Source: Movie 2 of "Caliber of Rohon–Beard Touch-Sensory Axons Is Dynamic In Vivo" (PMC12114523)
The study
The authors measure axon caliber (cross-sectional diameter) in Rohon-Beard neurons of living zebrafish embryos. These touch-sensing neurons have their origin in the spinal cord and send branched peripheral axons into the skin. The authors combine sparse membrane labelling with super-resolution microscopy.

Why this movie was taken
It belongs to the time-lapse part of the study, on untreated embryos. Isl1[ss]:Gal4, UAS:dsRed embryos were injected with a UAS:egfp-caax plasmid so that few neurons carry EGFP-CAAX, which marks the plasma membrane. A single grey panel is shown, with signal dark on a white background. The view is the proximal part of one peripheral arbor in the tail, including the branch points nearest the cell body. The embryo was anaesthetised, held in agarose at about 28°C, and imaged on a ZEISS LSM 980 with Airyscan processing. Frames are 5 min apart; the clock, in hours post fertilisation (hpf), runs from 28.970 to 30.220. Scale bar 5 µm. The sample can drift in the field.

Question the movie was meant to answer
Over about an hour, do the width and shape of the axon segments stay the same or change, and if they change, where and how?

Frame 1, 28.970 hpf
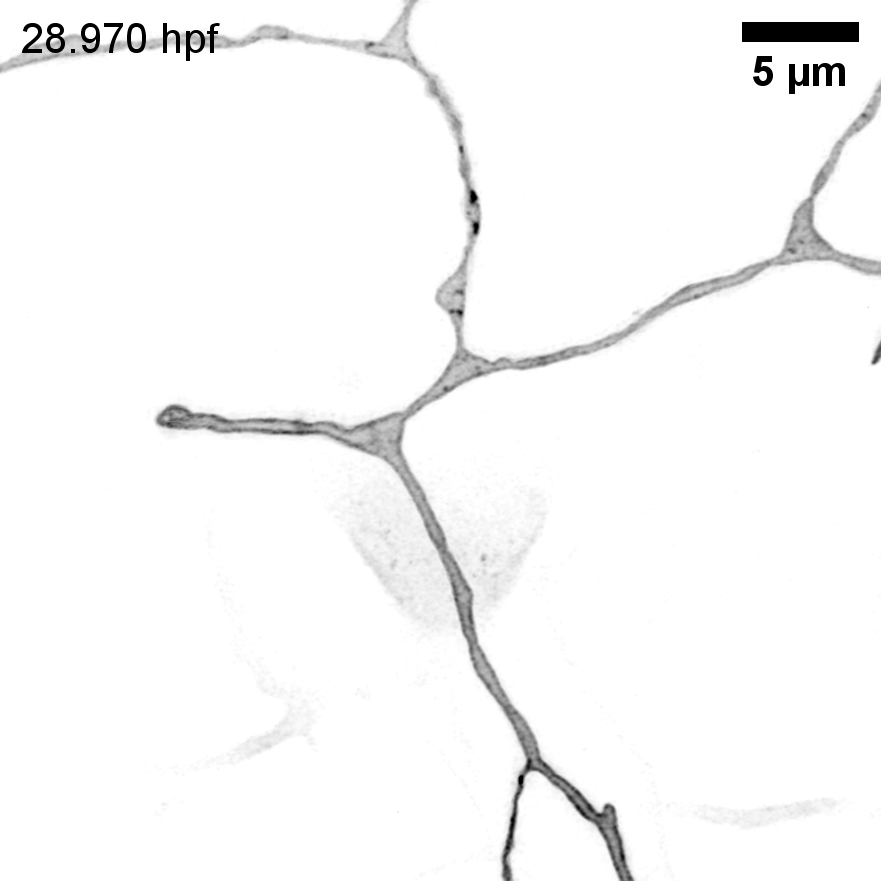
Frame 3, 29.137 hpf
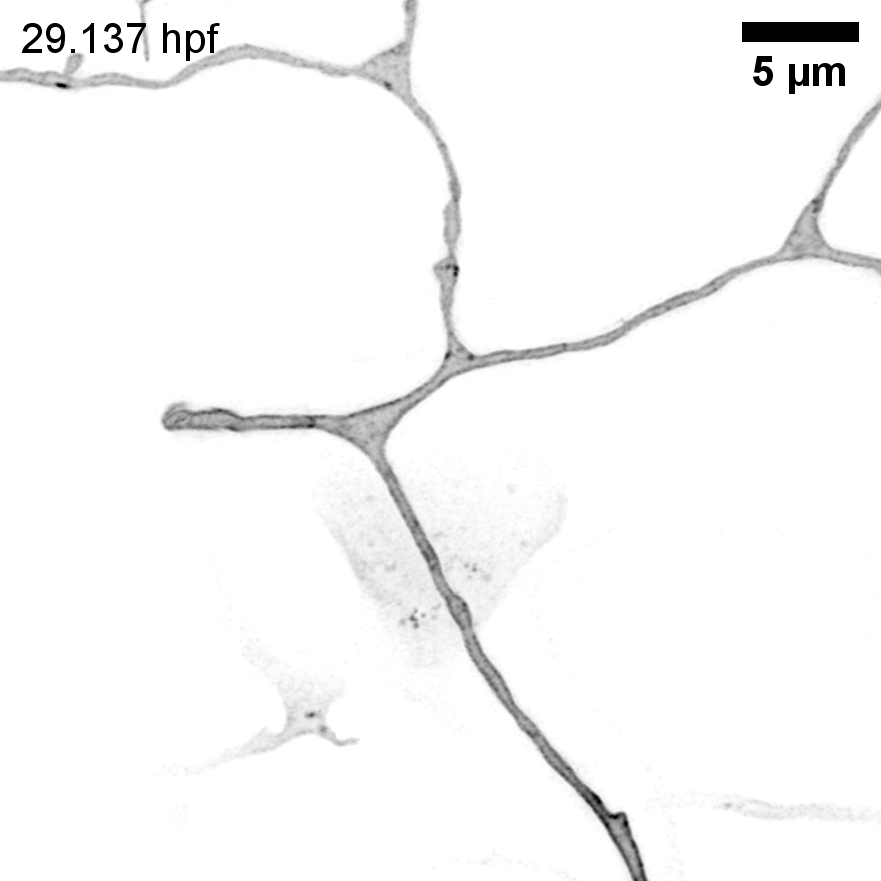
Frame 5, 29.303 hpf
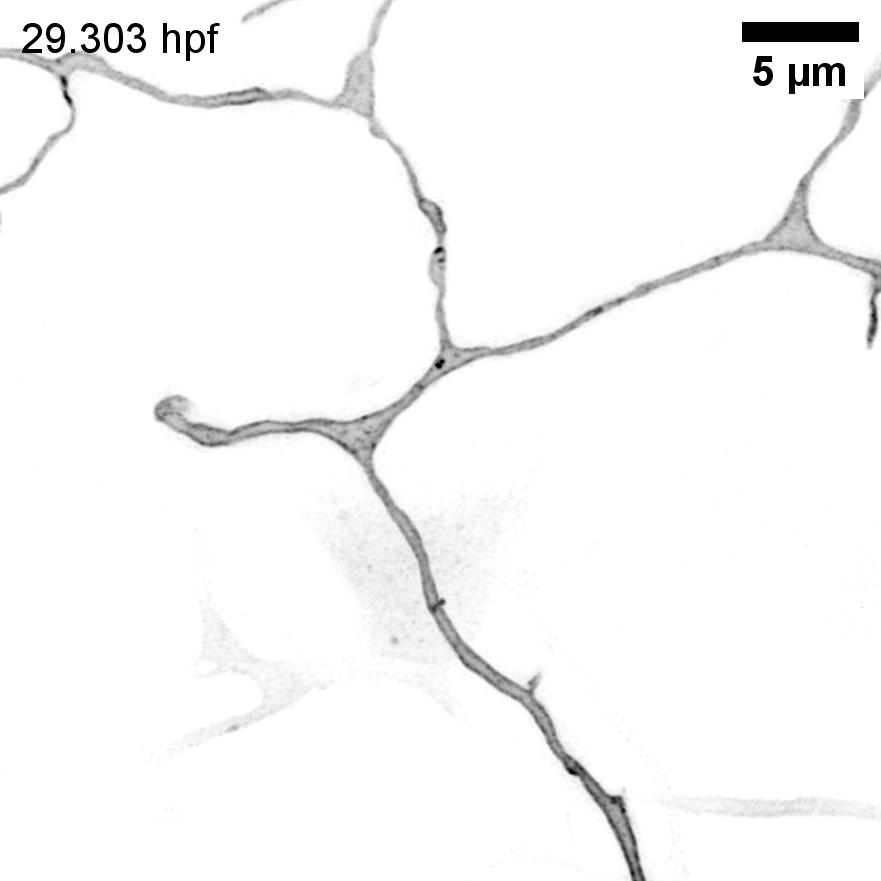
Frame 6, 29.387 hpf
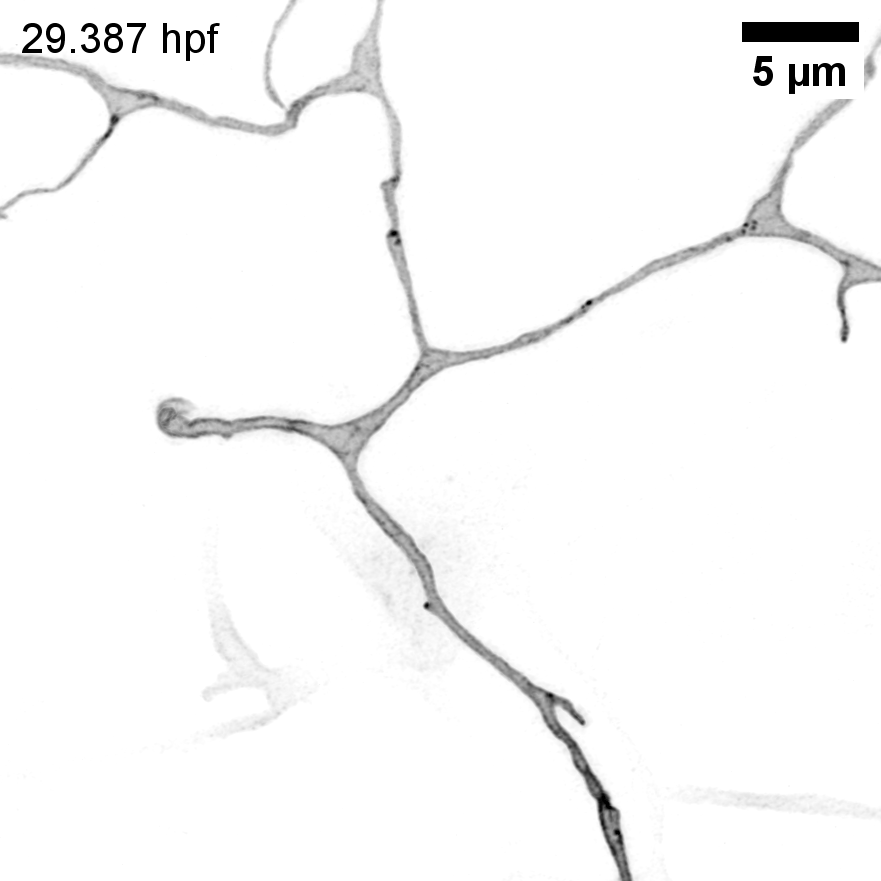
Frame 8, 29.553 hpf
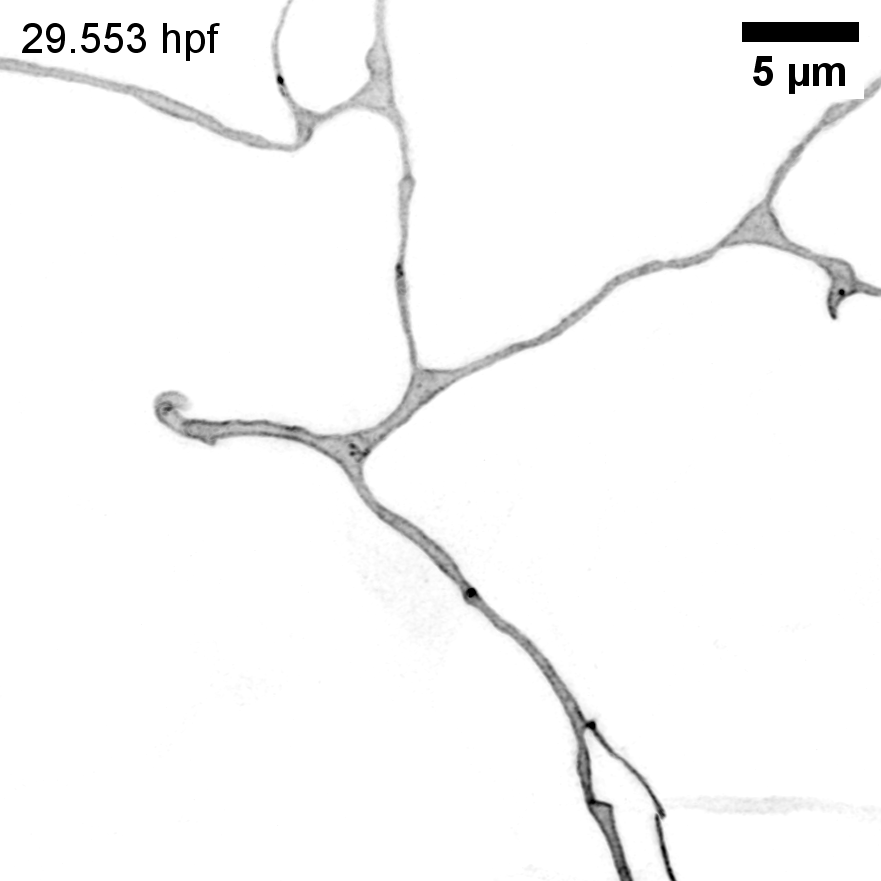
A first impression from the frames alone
The looped process shortens while its knob stays put and its shaft thickens. Frames: the knob keeps nearly the same place in the field while the lower junction moves toward it. By eye, their separation falls from about 9 µm (frame 1) to about 7.5 µm (frames 6-12) and 6.3-6.5 µm (frames 14-15). Over the same span the upper junction to far web distance stays nearly constant. From about frame 11 the shaft behind the knob becomes wider and wavier, reaching roughly 1 µm across in frames 13-15. Inference: the knob may be tethered, perhaps where the axon dives toward deeper tissue or the cell body, while the skin and the rest of the arbor slide over it. Slack axon would then fold or widen, so relative tissue movement could be a mechanical cause of local caliber change. The notes record the swelling but not the steady approach of junction and knob.

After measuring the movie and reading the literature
A sensory axon's entry segment shortens without thickening
In one axon of one zebrafish embryo, the stretch between the place where it seems to dive out of the skin and its first branch point looks about a quarter shorter after 70 minutes, with no lasting thickening, but a flat movie cannot tell true shortening from a steeper tilt.

What cannot be decided comes first. Separating a sliding skin from a tilting axon needs the 3D path length of this segment, and the movie is a flat single-channel projection. The count is one axon in one embryo, and none of the three other movies repeats the shortening.

A Rohon-Beard neuron has its cell body in the spinal cord and its peripheral arbor in the skin, so a short stretch of axon must bridge the two. The 'looped process' is very probably that stretch. The authors label it segment i, the most proximal, in a still of this movie, and Fig 1D shows the same rod with a rounded end as P, the branch from spinal cord to skin. The knob is then the axon turning downward, seen nearly end-on.

The shortening is in the pixels. Knob to first junction falls from 9.7 to 7.0 µm over 70 min, at -2.03±0.19 µm/h, for thresholds 25 to 60. The knob nears the second and third junctions at similar rates, while first and third junctions keep their distance. The arbor is not perfectly rigid: the distance to a fourth junction also falls by about 10%.

The thickening is not supported as a trend. Mean width is 0.69, 0.68 and 0.69 µm in successive thirds. Had the shaft stored the lost length, frames 13-15 should reach 0.79 µm (volume kept) or 0.90 µm (area kept); they give 0.73, against 0.70 in frames 1-3. A small late widening is not excluded. Swellings behind the knob come and go from early frames. The authors' trace of segment i shows fluctuation and no obvious sustained rise.

Two causes remain close. Sliding of the arbor over a held dive point is favoured by the stable junction spacing and by 0.7-0.9 µm of shortening before the background fades. In Movie 1 another arbor shears by about 2-3 µm against its exit, by eye, but does not shorten. Against sliding, one out-of-focus axon moves with the arbor rather than the knob. Local tilt is favoured by the focus drift from frame 6, by loss of the knob end at frame 16, by constant width, and by higher signal per unit length in frames 13-15. It would need about 44 degrees of dip in this segment alone.

Notochord shifts past spinal motor neurons at 3.6-8.9 µm/h in embryos of similar age (PMC5147773), so the rate is ordinary. What is left as new is a single measured case of a shortening entry segment; its link to caliber is not supported and its cause is untested.

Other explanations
1. Local tilt: only the P segment dips more steeply (0.38). For: strong focus drift from frame 6; the knob end is lost at frame 16; constant width with falling length, and somewhat higher signal per length late, both fit foreshortening. Against: J1-J3 unchanged, so a global tilt about the vertical axis is excluded; from a flat start it needs about 44 degrees, or 6.7 µm of depth; part of the shortening precedes the fading; the knob's edge gradient falls only from 19.7 (frame 2) to 17.8 (frame 15), although frame 1 was 26.8.
2. Loss of the knob end at the stack limit as the sole cause of frames 1-15 (0.07). For: it clearly happens at frames 16-17. Against: the curl persists to frame 15.
3. Active shortening by the axon's own tension (0.07). For: Drosophila axons take up slack (PMC5660205). Against: no force test; not separable from passive sliding and can coexist with it.
4. First reader's slack that folds or widens the shaft (under 0.1). Width has no trend and path equals chord. Limits: the path is smoothed, so fine waviness is not measured; a small late widening is not excluded.
5. Free tip or retracting branch (under 0.05): contradicted by the authors' labelling.
6. Mitotic basal cell under the axon (under 0.05): the paper's round-to-flat path ratio, about 0.78, is similar in size, but border-to-border length there changes most within one 5 min interval (Fig 8B), whereas this is steady for 70 min.

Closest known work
Nearest: PMC5147773 (opened). In zebrafish from 22 hpf the notochord shifts caudally relative to spinal motor neurons at 3.6 rising to 8.9 µm/h while axons span both tissues. Same: axons of spinal neurons crossing tissues that move at µm/h rates. Differs: motor axons and notochord, not sensory axons and skin. Left as new: one example of in-plane shortening of a Rohon-Beard entry segment at about 2 µm/h without a width trend, cause untested.
PMC12114523 (source, opened): same segment and its caliber; its length change not found in what I read.
PMC5660205 (opened): Drosophila axons buckle then contract straight within 5 min on unstretching; diameter first rises by volume conservation, then falls. Differs: manipulated dissected preparation.
PMC3121664 (opened): Rohon-Beard peripheral axon exit and branching; no shortening of the exit segment in the passages read.
PMC8327291 (listing only): notochord and axis elongation.

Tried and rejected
Width increase of the shaft (no trend). Folded path hiding length (path equals chord after smoothing). Global tilt or zoom (J1-J3 constant). Threshold dependence (none at 25-60). Out-of-focus structures as a deep reference: too few, depth unknown, and the one that could be followed moved with the arbor. Movie 1 exit-to-node distance by eye on gridded frames: about 68 px at frame 75 and 67 px at frame 90 (0.208 µm/px), so direction changes but length does not. Movie 3 kink sequence: no landmarks for end-to-end length. Stack depth or step in the Methods: not found in the passages searched.

